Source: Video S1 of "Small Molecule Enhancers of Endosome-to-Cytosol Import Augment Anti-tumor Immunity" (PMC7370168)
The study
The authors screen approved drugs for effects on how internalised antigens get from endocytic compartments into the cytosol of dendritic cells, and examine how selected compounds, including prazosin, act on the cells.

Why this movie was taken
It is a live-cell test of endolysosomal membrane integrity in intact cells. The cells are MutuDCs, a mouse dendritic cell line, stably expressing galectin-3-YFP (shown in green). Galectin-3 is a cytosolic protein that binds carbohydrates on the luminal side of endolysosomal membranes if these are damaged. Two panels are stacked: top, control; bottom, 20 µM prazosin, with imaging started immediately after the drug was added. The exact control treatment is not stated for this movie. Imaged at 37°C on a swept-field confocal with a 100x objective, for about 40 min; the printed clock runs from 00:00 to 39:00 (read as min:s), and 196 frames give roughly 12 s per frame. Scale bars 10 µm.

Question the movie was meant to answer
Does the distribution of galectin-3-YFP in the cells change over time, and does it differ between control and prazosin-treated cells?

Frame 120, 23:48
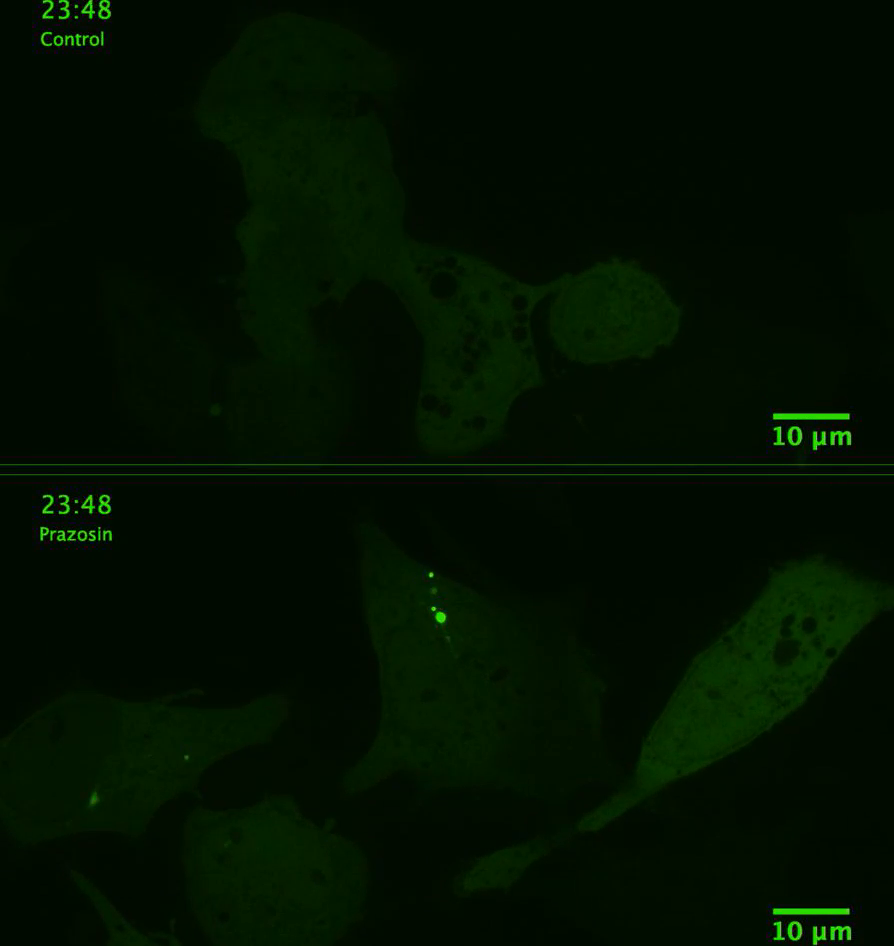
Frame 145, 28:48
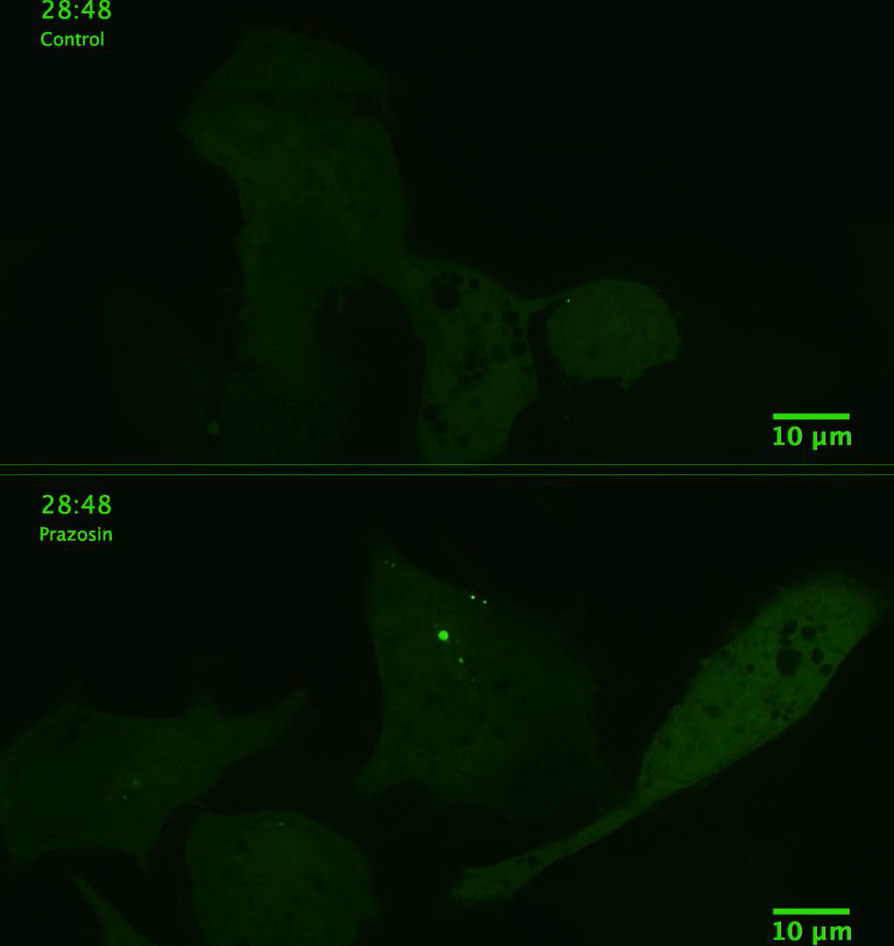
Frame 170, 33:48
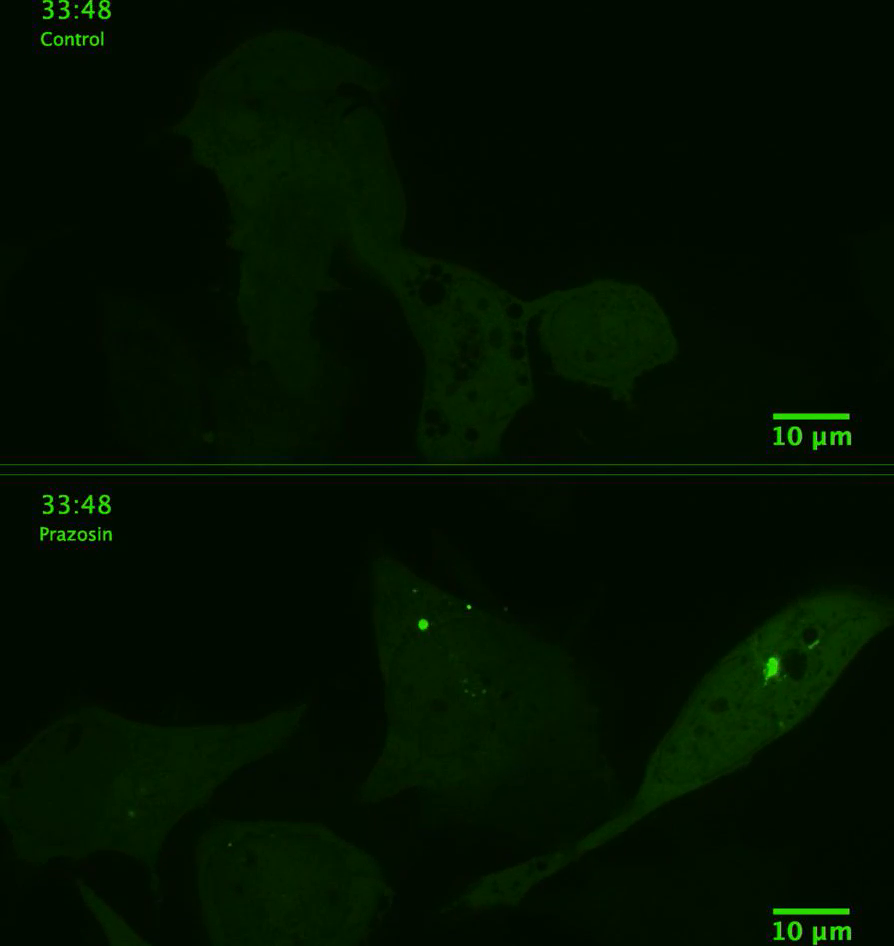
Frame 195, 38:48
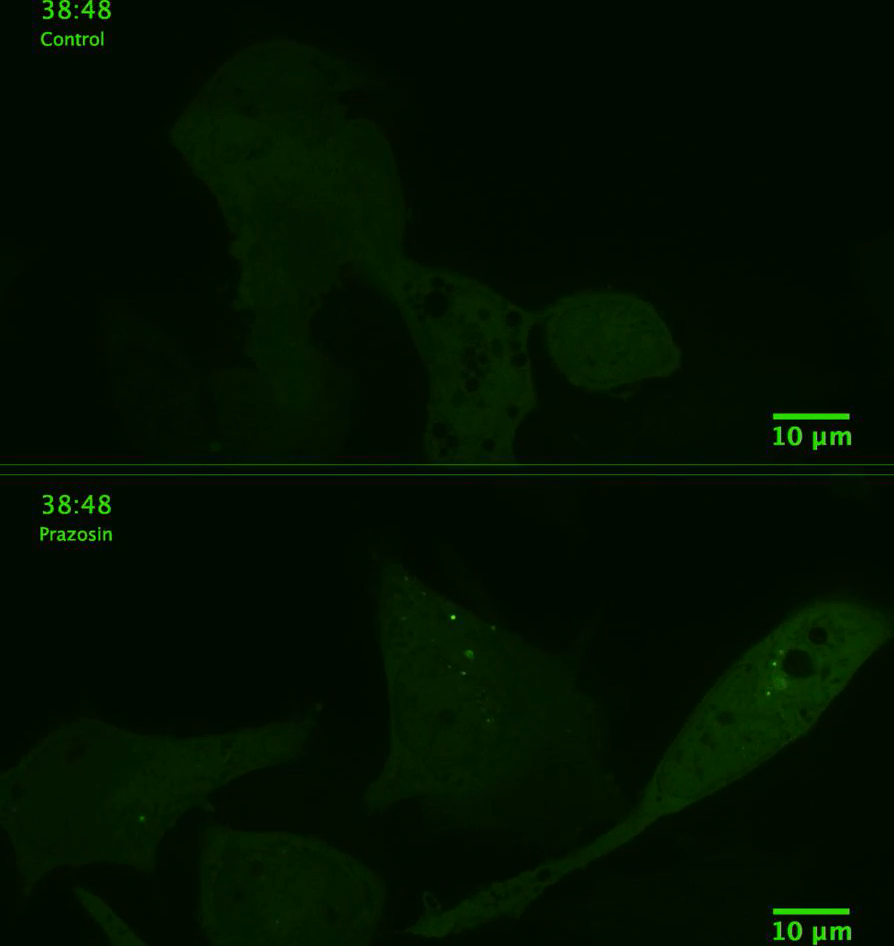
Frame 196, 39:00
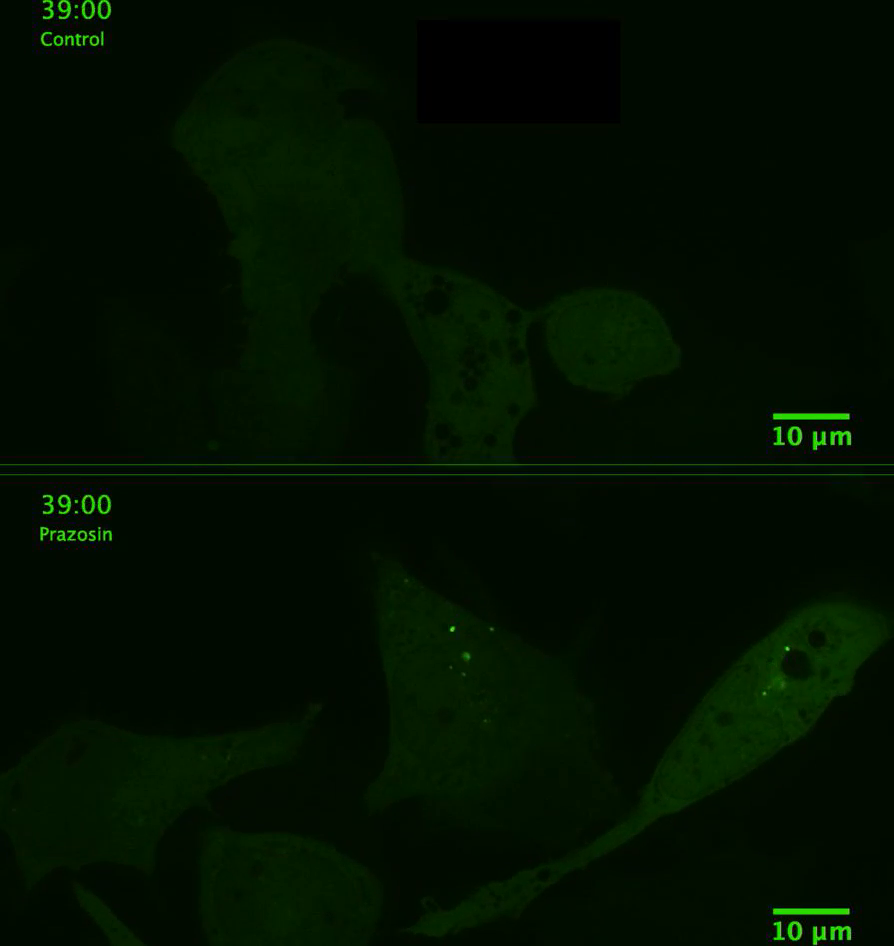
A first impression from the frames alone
Two small vacuoles disappear as a branched galectin-3 streak appears, suggesting collapse of vacuoles into damaged tubules. Seen: a pair of dark vacuoles about 1-1.5 µm wide shrinks and is lost around 29:00-29:24. A branched, tapering galectin-3-YFP streak replaces it and reaches about 6 µm. The central cell loses a similar pair at 19:24-20:00 as its first punctum appears and then elongates. Known: galectin-3 marks damaged endolysosomes, commonly as puncta or rings. Inference: a ruptured vacuole may lose volume and leave its membrane as folds or tubules. The areas are plausible: two such spheres hold roughly 6-14 µm² of membrane, more than a 6 µm tubule of an assumed 0.2 µm diameter would need. Alternatives are fusion of the pair with the large vacuole, damage to a separate tubular network, or a needle-like drug deposit.

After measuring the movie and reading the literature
Vacuoles vanish as drug-induced damage streaks appear
In two of four prazosin-treated dendritic cells in one film, a pair of small vacuoles disappeared within about 36 seconds as a bright membrane-damage spot appeared about 2 µm away and grew into a streak, but the film cannot show that the vacuoles became the streak.

Whether the vacuoles become the streak cannot be tested here: the film has one channel, one plane and no membrane or content marker. What can be tested is timing and place, in four treated cells.

Prazosin is a weak base trapped in acidic compartments, and the source paper shows that it makes them leak. Galectin-3-YFP lights up where luminal sugars become exposed.

The event is real. In the brightest cell the pair was stable for minutes, began to shrink at frames 145-146, was nearly gone at 147 and absent at 148. Galectin-3 was at baseline through 146, appeared as a small spot at 147 and then expanded. The large neighbouring vacuole did not gain area and overall brightness was flat, so focus loss, bleaching or fusion explain it poorly. In the central cell a similar pair is lost at frames 98-100, with the first spot at 99. That makes 2 of 4 treated cells. Control cells show occasional spots but no streaks in the frames sampled.

The step to collapse is weaker. In both cells the first spot is about 2 µm from the vacuoles, not on their rims. Loss clearly begins before galectin-3 in only one of the two; in the other they coincide within a frame. An onset-centred measure in the central cell shows no drop until one frame later. A third vacuole there, 7 µm away, fades at the same time with no galectin-3 on it. In the other two cells the first streak starts with no resolved vacuole lost at the site; in one of them a vacuole sits beside the bright body for over two minutes and vanishes only when new streaks form nearby. Vacuole tracks end no faster overall in treated cells than in control (crude). Losses this large are uncommon at sampled sites of the bright cell (5.0% for over half), but that comparison is informal.

The best reading is a damaged tubular endolysosome near vacuoles that lose volume in the same episode. Dextran-filled streaks in Fig 4D support tubular endolysosomes under this drug. Collapse into the streak remains possible, as folding could fall between 12 s frames; coincidence also remains possible.

The paper reports the galectin-3 bursts on tubular compartments and appears to print this very streak, but I found no mention of vacuole loss. Galectin-marked vacuole remnants being pulled apart is known in Shigella infection, and osmotic shrinkage aiding tubule budding is known. What is left is a timing association in two cells. A membrane marker, preloaded dextran and fast 3D imaging would decide it.

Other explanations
1. Rupture and collapse of the pair into galectin-3 tubules, the first reader's idea (about 27%). For: loss at onset in 2 of 4 cells, same frame in the central cell; the streak then covers part of the site; no gain by the large vacuole. Against: offset of the first spot (2 of 2), loss before galectin-3 (1 of 2), no rim stage, galectin-3 still rising about a minute after loss, 2 of 4 streaks without vacuole loss. A ruptured vacuole could fold to one side between 12 s frames, so it is not excluded. The membrane-area budget shows only that it is possible.

2. Coincidence with ordinary shrinkage, tubulation or movement out of plane (about 20%). For: vacuoles come and go in control and treated cells (inflated by identity switches); macropinosomes shrink osmotically; a vacuole 7 µm away was lost at the same time in the central cell. Against: in the bright cell 5.0% of sampled vacuole-containing sites lost over half their darkness in a similar window and 0.7% lost over 75%. The observed loss is 77% centred on the punctum but 68% centred on the pair, so the rarer figure depends on the centre chosen. Sampling overlapped and included the event, and only 17 sites were usable in the central cell; this is a guide, not a P value.

3. Fusion with the large vacuole (about 3%): no area gain, though my expected gain of about 9% is near the scatter; no such neighbour in the central cell.

4. Needle-like drug deposit (about 5%): the straight streak in the lower cell (1 of 4) suits it; other streaks branch and bend, and the lower one shortens to a blob.

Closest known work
Nearest opened: PMC7370168 (source): the same galectin-3 streaks, called tubular. Left as new: only the timing of vacuole loss at onset in 2 of 4 cells and the roughly 2 µm offset of the first spot.

PMC10844605 (opened in passages): damaged Shigella-containing vacuoles marked by galectin-3 are pulled apart and carried along microtubules. Same: damaged vacuole membrane is remodelled and moved. Differs: bacterial, and galectin-3 outlines the vacuole first, which is not seen here.

PMC7416114 (opened in passages): sphingomyelin exposure precedes abrupt galectin-8 recruitment on bacteria-containing vacuoles, so galectin can be a late marker. No vacuole-to-tubule conversion in the passages read.

PMC9203271 (opened in passages): osmotic macropinosome shrinkage aids tubular budding. Differs: no damage or galectin in the passages read.

Search abstracts only: PMC12459091 and PMC11188082 (damaged lysosomes tubulate under LRRK2/JIP4), PMC8203412 (premacropinosomes turn into Rab10 tubules), PMC4868309 (macropinosomes in Shigella escape), PMC7614779 (perforin-2 endocytic escape).

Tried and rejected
The first vacuole segmentation merged the pair with the large vacuole, giving a false fall from 15 to 11 µm²; fixed in a check. An intermediate script tracked background instead of the vacuole and was discarded. Automatic onset detection was dominated by cell-edge and debris hits, so the four onsets were taken by eye and verified by peak/background. Track-end rates (control 2.67, bright 1.18, central 2.42, left 2.34, lower 3.39 per 100 object-frames) are inflated by identity switches and are not used as statistics; they do not show faster loss in treated cells. An apparent second vacuole loss at (750,668), bright cell frame 148, was small (0.4-0.7 µm²) and near the segmentation limit, so it is not counted. The general claim that shrinkage precedes galectin-3 was narrowed to 1 of 2 cells. Checks failed.

